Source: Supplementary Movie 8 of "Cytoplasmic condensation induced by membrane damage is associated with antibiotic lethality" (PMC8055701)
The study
The authors film single Escherichia coli cells exposed to bactericidal antibiotics (kanamycin, ciprofloxacin, ampicillin) to study how the cells change in shape and appearance and how they die. In one part they change the osmolarity of the surrounding medium to alter turgor, the pressure inside the cell.

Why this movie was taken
It is the no-antibiotic control for the osmotic experiments. Wild-type strain W3110 was grown in LB with 250 mM sorbitol in a microfluidic chamber, then the flow was switched to LB without sorbitol (a 250 mM hypoosmotic downshift). The movie starts immediately after the switch. Single panel, phase contrast, no fluorescent marker; intact cells look dark on grey. The large square outlines and bright round features are not identified by the paper. The stated time between frames is 0.5 s, but the file contains repeated frames (1356), so the total duration is uncertain. No clock or scale bar is visible.

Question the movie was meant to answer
How do the size and appearance of untreated cells behave over time after a sudden drop in external osmolarity?

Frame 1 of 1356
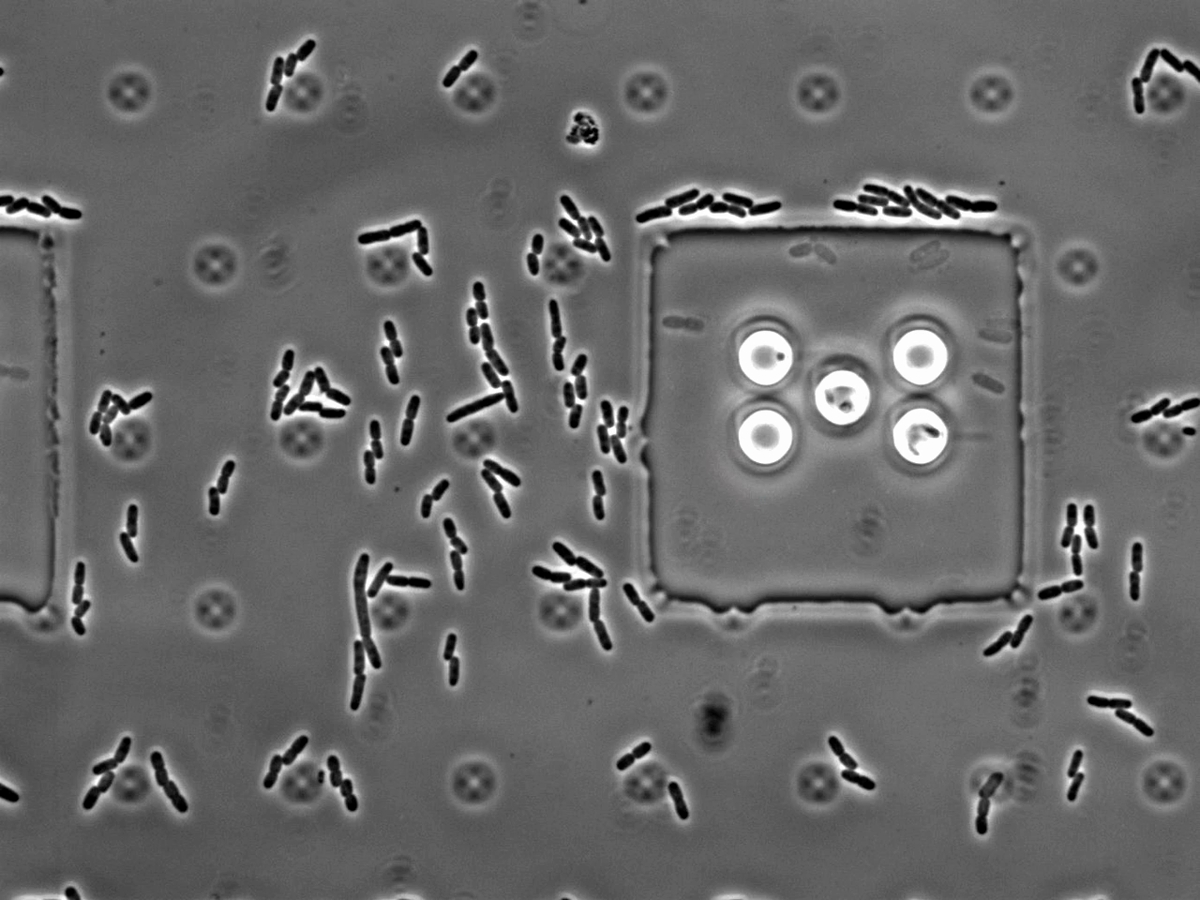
Each E. coli cell is a concentrated cytoplasm inside a water-permeable inner membrane, surrounded by a thin peptidoglycan wall and an outer membrane that share the mechanical load. From other work, cells growing in 250 mM sorbitol hold potassium, glutamate and other compatible solutes so that the interior stays more concentrated than the medium, and the resulting turgor keeps the envelope stretched. Removing the sorbitol steepens that gradient. Water should rush in within about a second, swelling the cell until the stretched envelope resists and membrane tension opens mechanosensitive channels such as MscL and MscS, which vent solutes. The experiment asks how far untreated cells swell and whether they recover. Phase contrast reports both outline and cytoplasmic density, so dilution or leakage would make cells paler.

At this moment most cells look intact and densely filled: they are uniformly dark, smooth rods with no evident bulges. Many are pairs with a pinched middle or short chains of siblings, as expected of a population that was growing and dividing; a few are much longer, probably from delayed division. The pale rods within the square outline may reflect local optics, so I would not call them lysed. Some water may already have entered, because filming began after the switch, so this frame is not a true pre-shock baseline.

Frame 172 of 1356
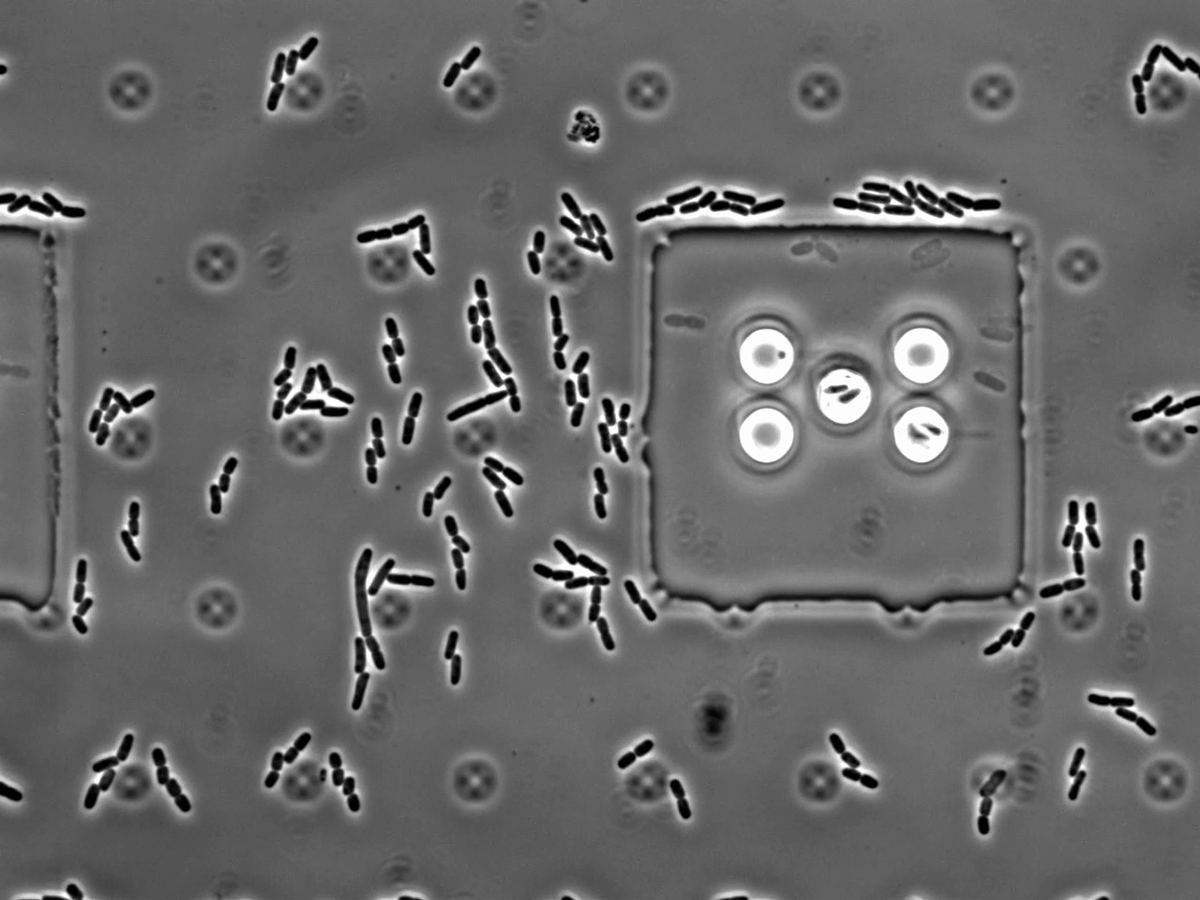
The untreated cells answer the downshift with a small swelling and a partial correction, not with lysis. All 16 short chains I could measure lengthen by about 1 to 4% (median 2%) in the first 33 frames or so, several times faster than they lengthen later. They then shorten together by about 0.6% over the next 15 frames and afterwards creep forward slowly. At 0.5 s per file frame this is about 16 s of swelling and 8 s of shrinkage. Water can enter within seconds (PMC3869158), so the slower rise probably follows gradual medium exchange. The shrinkage is what solute release through mechanosensitive channels would produce, though phase contrast cannot show the channels.

The cytoplasm darkens slightly as the chains shorten. Loss of water would do this, but so would the arrival of sorbitol-free, less refractive medium or a slight focus change. I see no widening, bulging, paling or lysis.

Division continues meanwhile. The longest filament separates from the normal-length cell at its end by about frame 60, and several rods, such as the end cell of the bent chain left of the square, acquire deep constrictions.

Rods inside two of the bright round features keep changing orientation and position, so these are probably loose cells in small wells, moved by swimming, flow or Brownian motion.

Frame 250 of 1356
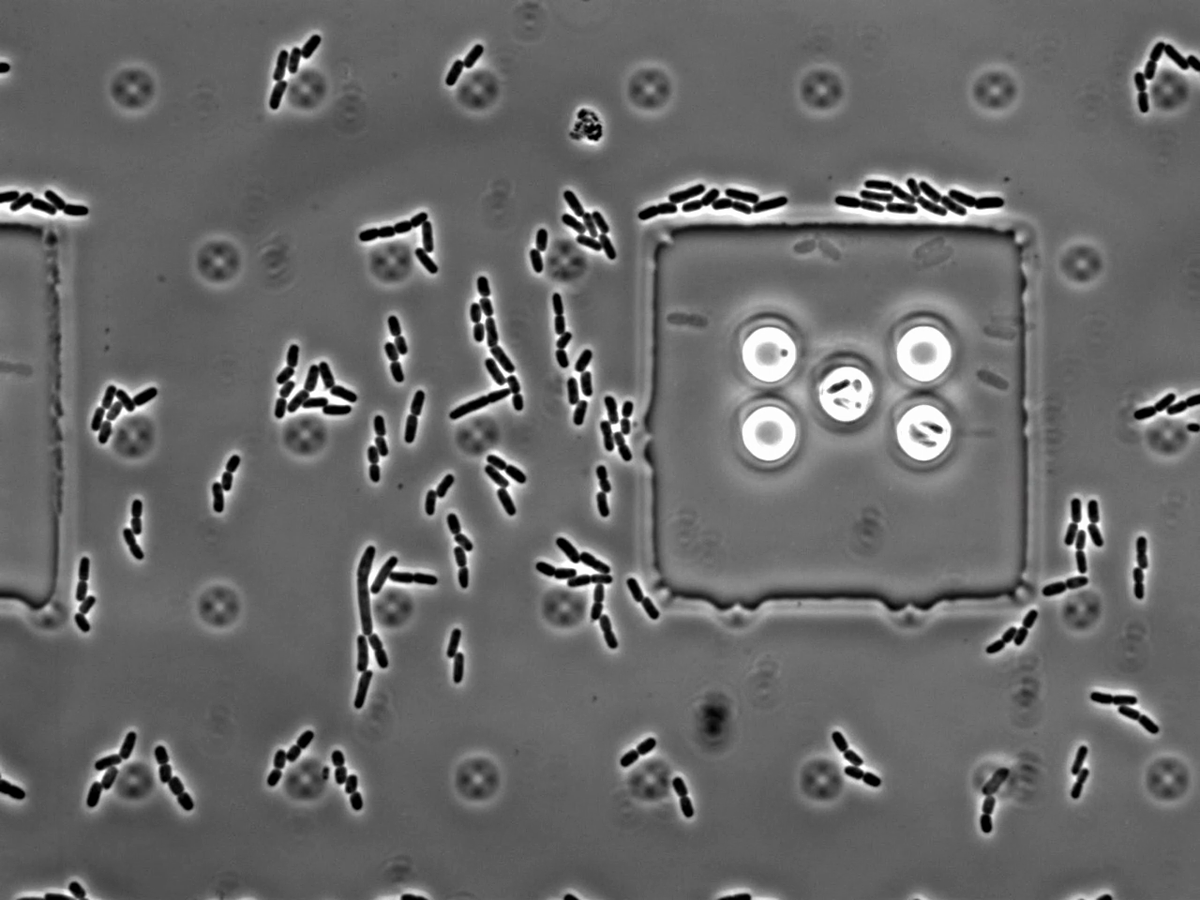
The untreated cells stay in the compact state that followed the early shrinkage and elongate slowly. Attached chains gain only about 1% in length over these 78 frames, a slower pace than in a rapidly growing LB culture if file frames are 0.5 s apart. The cytoplasm remains as dark as it became after the shrinkage, and no rod bulges, widens, pales or disappears.

Fast water entry is over, so the stretched envelope and any solute release have probably brought pressure to a tolerable level. A cell that has just vented potassium and other solutes would have less turgor and a more crowded interior until it rebuilds its pool, which could explain the slow elongation. That link is a guess, because nothing here reports turgor or solutes.

Division does not stop. The constriction in the cell beside the longest filament's end deepens, so that it looks like two joined cells by the end of the interval.

Rods in the central well keep reorienting, while the pair in the neighbouring well moves less. This fits loosely confined cells, but cannot distinguish swimming from passive motion.

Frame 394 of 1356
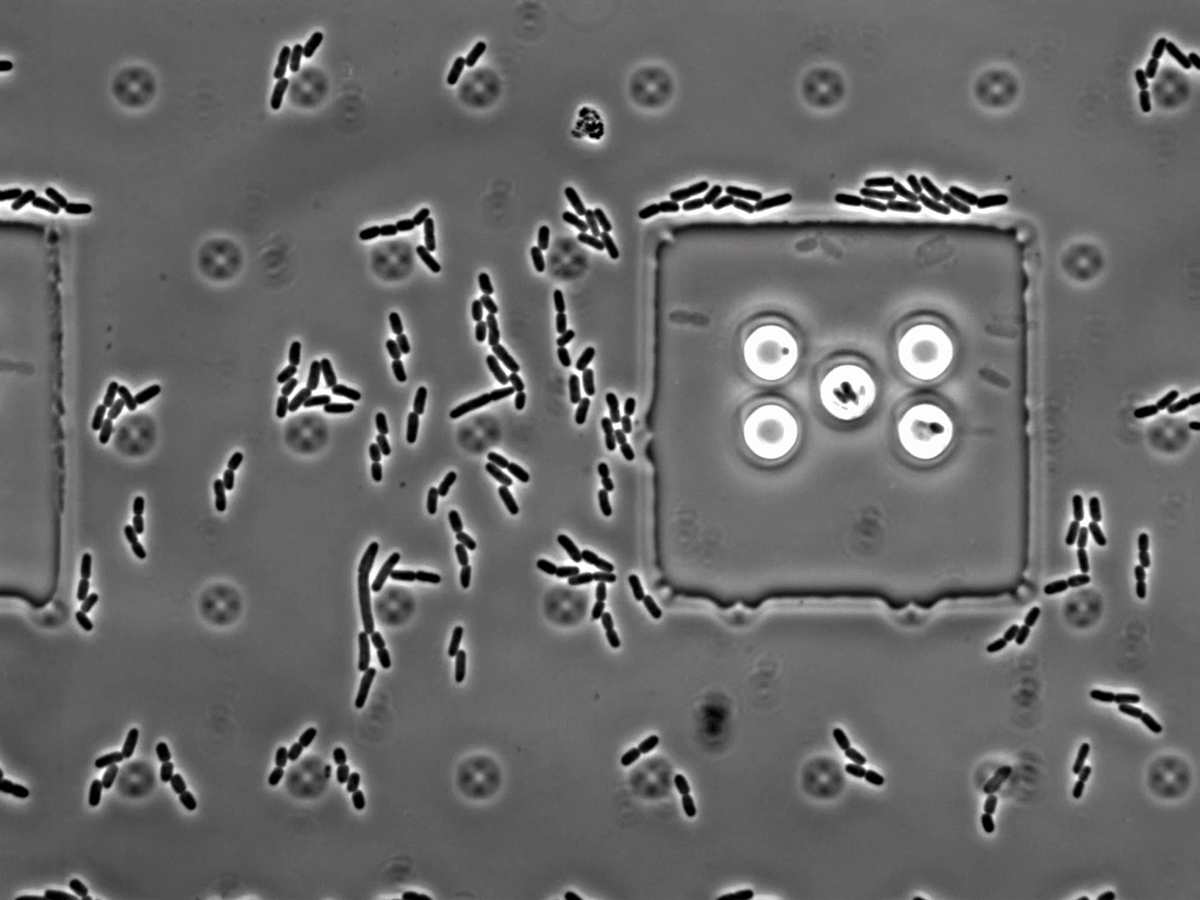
The untreated cells regain volume in this interval and then go on growing. Between about frames 260 and 310 all the measured chains lengthen by about 2%, roughly twice what their later growth pace would add in that time, and the cytoplasm becomes slightly paler. Faster lengthening with a less dense interior suggests water uptake, probably as the cells rebuild the solutes lost after the downshift and restore turgor. The fixed chamber marks keep nearly the same size and contrast through this step, so focus alone is an unlikely cause, although it may add to the paling. Nothing in the movie reports solutes or turgor directly.

From about frame 310 the lengthening settles to a steady pace, as expected of wall synthesis. Over the whole interval chains gain about 3 to 4%, and the packed rows along the square's upper edge about 1 to 3%. I see no bulging, widening or lysis. The two halves of the constricted cell beside the longest filament now stand apart at an angle, so that division looks complete.

In the central well the rods keep tumbling. In the neighbouring well the two side-by-side rods rearrange early in the interval, and one then appears as a short dark spot, probably a rod tipped toward end-on rather than a shortened cell.

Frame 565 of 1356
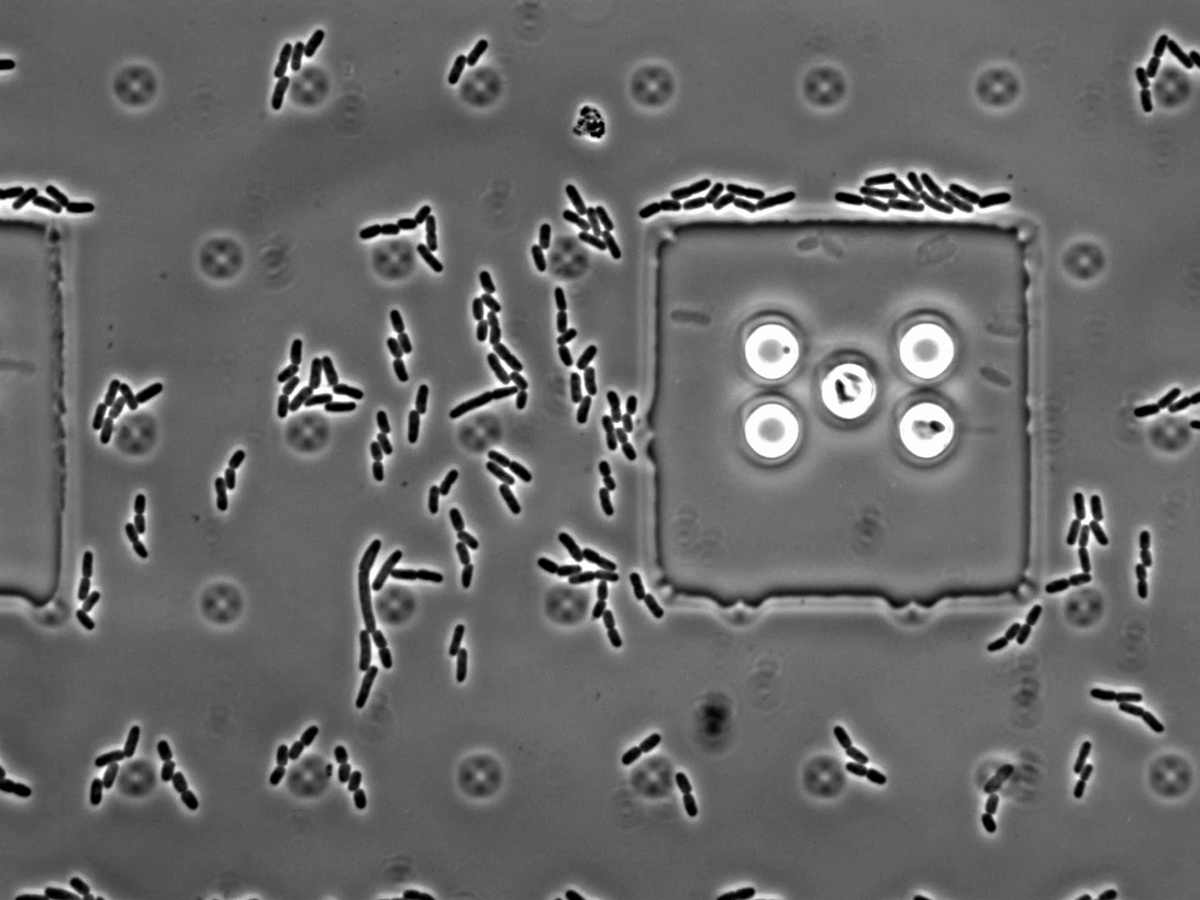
The untreated cells are growing steadily after the downshift rather than just surviving it. Chains lengthen by nearly 3%, the colonies cover about 4% more area, and the packed rows along the square's upper edge and the chain that includes the long filament span roughly 1 to 2% more. The pace is even, without the earlier surge or reversal, which favours wall synthesis over osmotic swelling. It also favours the longer reading of the clock: at 0.5 s per file frame the interval is about 85 s and the area doubles in about 25 to 30 minutes, whereas 28 s would mean an implausible 9 minutes.

The rods show no obvious widening, as expected if new peptidoglycan is being inserted along the side walls. In other work, *E. coli* elongation continues unaffected through small hyperosmotic shocks of up to 100 mM, while larger ones inhibit it (PMC8418109), so turgor does not set wall synthesis alone.

The cytoplasm stays dark, with no bulging or lysis. A constricted rod in the column of cells above the long, dark rod left of the square now appears as two cells bent at their junction.

Rods in the central well keep reorienting, and a second dark body shows briefly in the neighbouring well, consistent with a loose cell tipping or moving.

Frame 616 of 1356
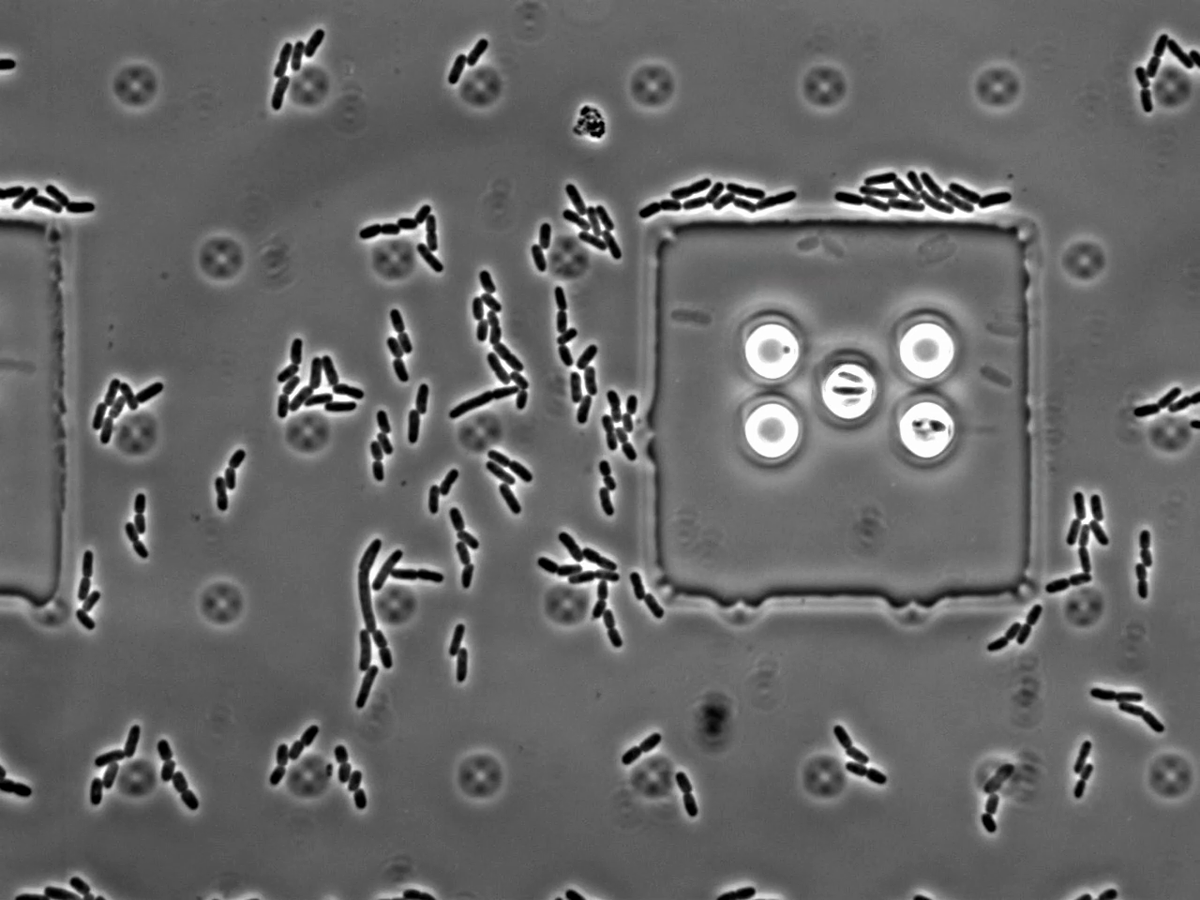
The untreated cells keep their outlines and dense cytoplasm, with no bulging, paling or obvious new separation. Chains lengthen by about 0.7% and the packed rows by 0.6% or less, too little to see by eye but in the same direction as before. At 0.5 s per file frame the interval is about 25 s, in which a cell doubling every 20 to 30 minutes would lengthen by about 1 to 1.5%, so within measurement error growth simply continues. Late swelling or delayed lysis large enough to change the cells visibly is not occurring here.

The loose cells in the central well pass through several arrangements and end as roughly parallel rods, still slender. In the neighbouring well, a second dark body appears midway and remains, probably a cell tipping or drifting into focus rather than a division product. Rod-shaped bacteria can turn this much within seconds by Brownian motion alone, so the movement does not prove active swimming.

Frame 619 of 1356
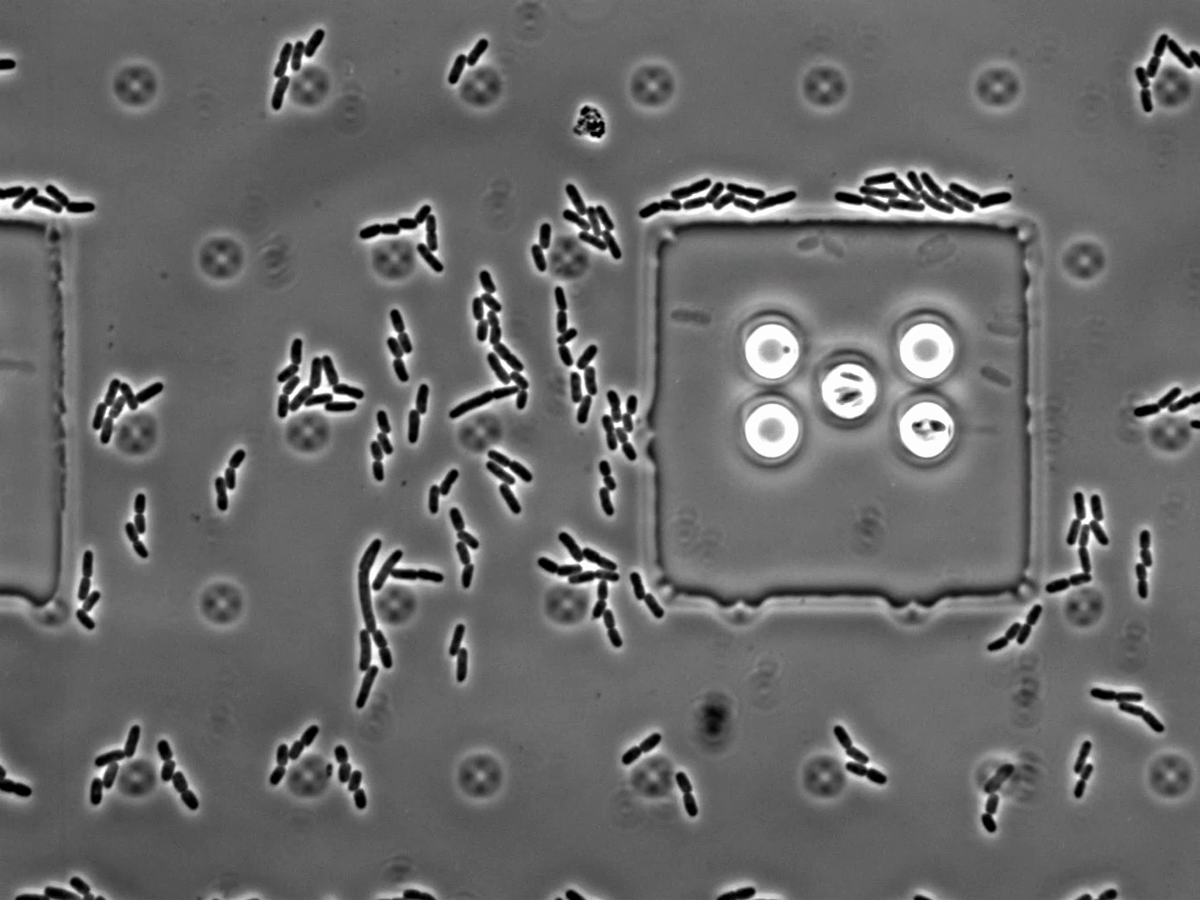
The attached untreated cells do not visibly change: rods, chains and the long filament keep the same outlines and dense cytoplasm, with no bulging, paling or lysis. The interval is only about 0.5 to 1.5 s, depending on how the repeated frames are counted, and growth in that time would add roughly 0.1% or less to cell length, far below what can be resolved. The stillness therefore says nothing new about elongation. It does rule out a sudden turgor-driven rupture among these cells at this moment.

Only the loose cells in the central well clearly move. Their roughly parallel rods tilt by something like 15 to 25 degrees, and the lower ones now overlap or cross. A rod a few micrometres long can turn about that far in a second by thermal motion, so swimming is possible but not needed. The dark bodies in the neighbouring well barely shift, perhaps because they are more tightly confined or touching the wall.

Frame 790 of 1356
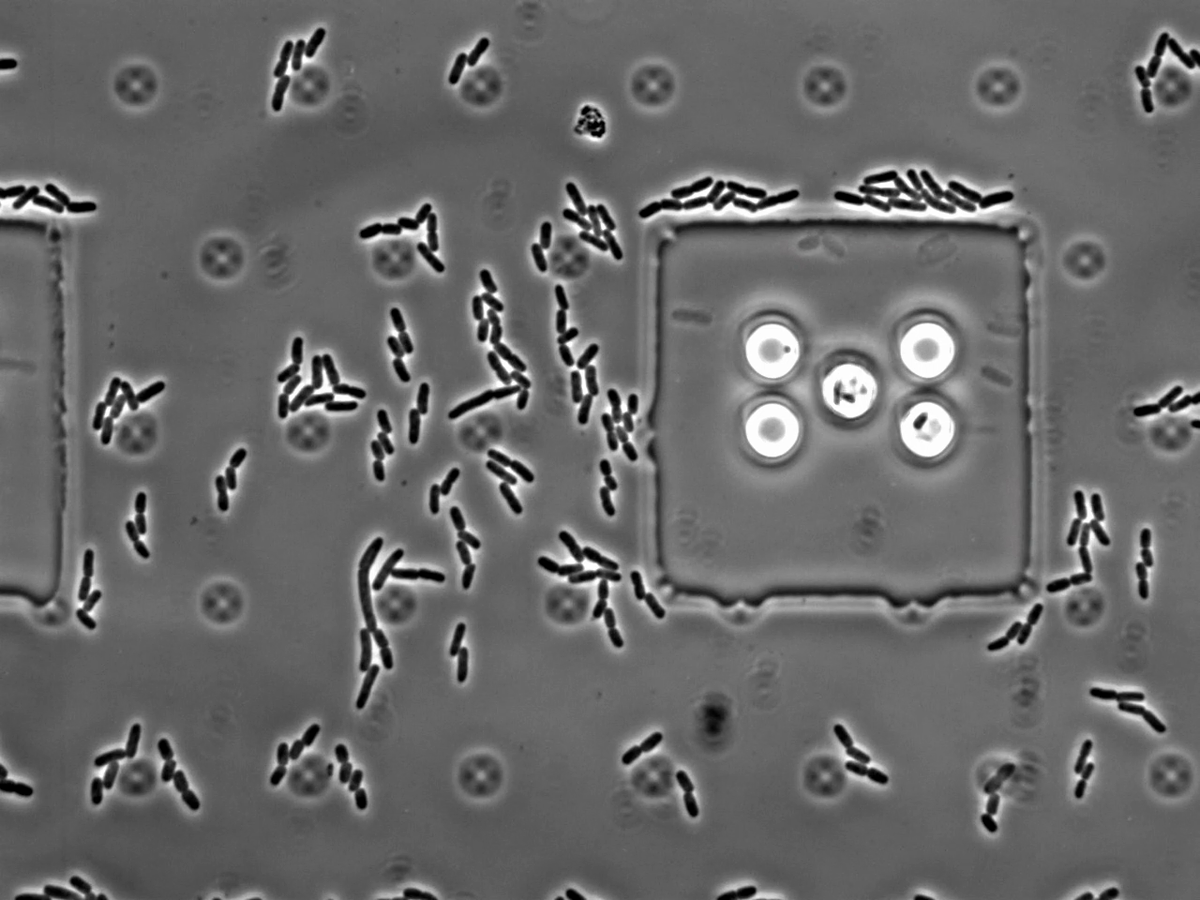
The attached cells keep elongating and dividing, with no visible sign of envelope failure. Chains gain about 2% in length, the packed rows along the square's upper edge and the chain containing the long filament span about 1.5 to 2% more, and the area covered by the colonies rises by about 4%. At 0.5 s per file frame the interval is about 85 s, and that area gain corresponds to a doubling time near 23 minutes, ordinary for LB. If the interval were only 28 s the cells would be doubling in under 8 minutes, so the longer clock is almost certainly right. Row spans lag behind area because siblings fold alongside one another.

The rods do not obviously widen, bulge or pale, as expected of wall synthesis rather than continued swelling. In the column of cells above the long, dark rod, a diagonal rod that was pinched now looks like two rounded cells, so septation is proceeding. I see no further shrinkage phase.

Rods in the central well keep tumbling, ending as short, dark bodies that are probably partly tipped. In the neighbouring well, one body stays dark while another becomes pale and then holds its position. It has probably tilted or left focus; lysis would also lower contrast, but the well's optics make that impossible to judge.

